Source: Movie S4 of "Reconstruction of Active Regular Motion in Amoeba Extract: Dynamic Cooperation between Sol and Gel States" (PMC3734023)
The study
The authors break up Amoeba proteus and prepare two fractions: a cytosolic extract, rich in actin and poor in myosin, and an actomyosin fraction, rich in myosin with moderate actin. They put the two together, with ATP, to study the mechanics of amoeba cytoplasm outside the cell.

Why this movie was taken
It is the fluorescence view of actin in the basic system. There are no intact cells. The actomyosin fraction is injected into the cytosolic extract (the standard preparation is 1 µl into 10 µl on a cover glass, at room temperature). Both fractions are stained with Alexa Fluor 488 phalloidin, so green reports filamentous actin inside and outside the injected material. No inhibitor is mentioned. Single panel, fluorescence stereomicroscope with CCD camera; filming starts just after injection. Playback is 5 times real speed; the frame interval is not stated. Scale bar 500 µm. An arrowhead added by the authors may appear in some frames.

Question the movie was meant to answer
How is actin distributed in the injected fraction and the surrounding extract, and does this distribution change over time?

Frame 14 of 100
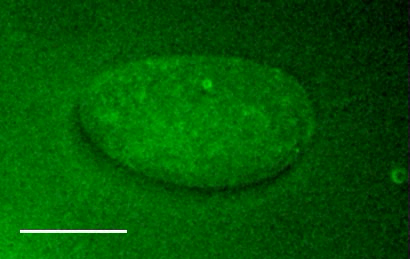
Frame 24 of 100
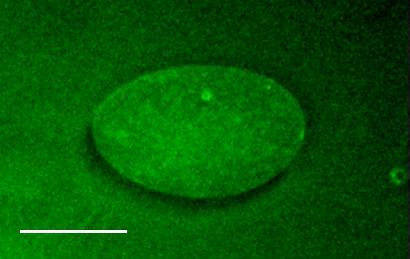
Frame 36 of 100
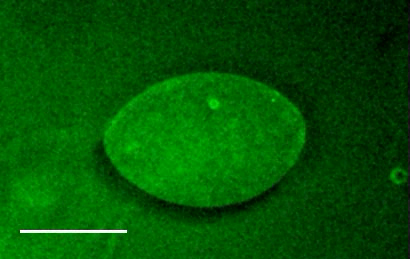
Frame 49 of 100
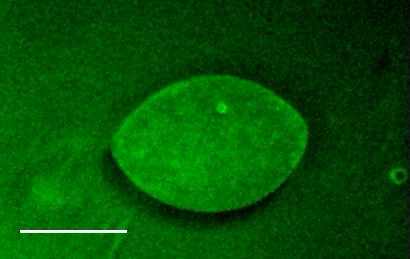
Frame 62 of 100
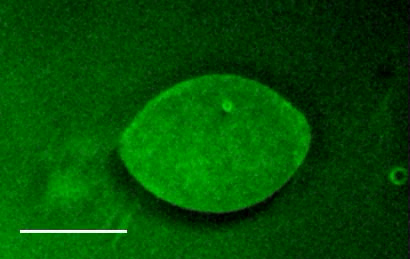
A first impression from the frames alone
A cortex-like F-actin rim arises from nearly even material and is most marked after the flank opens. Seen: there is no rim at frame 1. A thin broken line appears by frame 24, covers more of the edge by frame 36, and persists through the plateau. At frames 99-100 it is strongest relative to a dimmer interior, and it is absent on the opened flank. Inference: a cortex can self-organise at the boundary between myosin-rich and actin-rich fractions without membrane anchors. Possible causes are new filaments where the fractions meet, myosin drawing filaments outward, or fluid loss compacting the surface first. The late gain as the body shrinks favours compaction of an existing layer over steady assembly. Edge-on viewing of a curved sheet is the main optical rival, but it should act wherever the edge is similarly curved.

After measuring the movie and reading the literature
Amoeba extract droplet grows an actin-rich skin
In the one actin-labelled movie, a droplet of myosin-rich amoeba extract starts without a bright edge, grows a patchy actin skin mostly after its early fast shrinking, and later breaks open on one side; the original paper already reports the skin and the break.

What cannot be tested comes first. There is one actin-labelled body and no volume dye, depth stack, labelled myosin or drug on the rim, so cause is inference.

What is seen is clear. In the first frames brightness falls off towards the edge, as in a body without a skin. Mean rim excess over the whole outline climbs from -9 grey levels to +7 by frames 36-40 and about +13 from frame 60, covering some 0.7 of the outline. It is steady across an exposure drop between frames 65 and 66. A simulated uniform body gives the opposite sign. Before opening, rim strength is unrelated to edge step, so sharpening does not explain it; at frames 98-100 the two do correlate.

From about frame 81 the lower flank opens and its rim is lost. Between frames 91 and 100 three of five arcs gain, most at the right corner (26 to 44), but the upper right does not and the outline average does not rise. The opened flank was weakly rimmed beforehand.

The first reader's interpretation is partly supported. A boundary layer without a membrane is well supported, because electron microscopy in the paper shows aggregated actin and myosin at that interface. Compaction over steady assembly is not. Half the area fall is over by frame 8, while half the rim rise comes near frame 23. Delayed interfacial gelation, with local compaction at the end, fits better, but contraction within the surface and height changes are unmeasured. A dark band on the lower side before any rim warns that oblique viewing or refraction may exaggerate the asymmetry.

In Movie S2, unlabelled, a bright edge grows on the lower half before the first effusion. Movie S3 shows bright-edged husks by eye. Three of 3 openings examined lie in below-median arcs, but in none is the site shown to be the weakest, and chance would give this one time in eight.

The main points are in the source paper: text, Figure 1D and the Movie S4 legend state diffuse actin, accumulation at the boundary after tens of seconds, then a break with effusion. Figure S4 adds restricted water flux and failure of weak regions. Periphery-first densification of membrane-free actomyosin is known from purified sheets. What is left is the lag and the patchiness, in one body: a note, not a discovery.

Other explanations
1. Compaction of an existing surface layer as main cause (about 30%). For: late gain in three of five arcs during shrinkage. Against: the main rise lags the shrinkage, and the outline average shows no late gain.
2. Edge-on view of a uniform body (below 5%). Simulated uniform ellipsoid and disc give negative rim values (-18.4, -4.6). Edge-on viewing of a real shell would amplify it, so thickness and concentration cannot be read.
3. Sharpening by camera or codec (below 5%). Rim excess does not follow edge step across angle at frames 36-40, 60-64, 77-80 (rho -0.06, -0.05, 0.08). Against my reading: at frames 98-100 they do correlate (rho 0.76), so the size of the late local gain is less secure, although the opened flank, with neither step nor rim, may itself produce that correlation.
4. Refraction, shadow or oblique stereomicroscope view (about 10% as main cause; likely shapes the asymmetry). For: a dark band lies on the lower side from frame 5, before any rim, on the weak-rim side. Against: rim on most of the outline, EM agreement, loss at opening.
5. Phalloidin stabilising filaments. It was in both fractions with no control; EM and unlabelled bodies still show a distinct edge.
6. New assembly, transport by myosin, or capture from the extract: cannot be separated. The dark band could be depletion or optics.

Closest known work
Nearest: PMC3734023 (opened), the source, same movie and same claim; what is left is only a time course, an angular profile and the lag behind shrinkage, in one body. PMC6018151 (passages opened): membrane-free purified actomyosin sheets contract first at the free boundary, density rises first at the periphery and fluid is expelled; differs in being one uniform gel, with no second extract, rupture or effusion. PMC7295813 (passages opened): Xenopus extract droplets with surface and bulk actomyosin, but bounded by lipid. Abstracts only: PMC7349012 (minimal cortices at emulsion interfaces), PMC9678364 (simulated rings and cortices), PMC9037949 (cortex rupture in Dictyostelium).

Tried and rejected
Threshold segmentation with a plane background failed on the lower side before about frame 40; edges were then traced by dynamic programming. That trace misbehaves at lower left in frames 97-98 and picks up the bead near 285 degrees from frame 80; late values were rechecked by radial lines. Sharpening was rejected before opening but not for frames 98-100. Uniform-body projection rejected by simulation. Whole-outline shells in S2 gave no rim. S2 sector values after frame 713 in a check used a displaced centre and were dropped. 'Opens at the weakest point' was tested and downgraded. Filament mass balance was not attempted: background and height are uncontrolled.

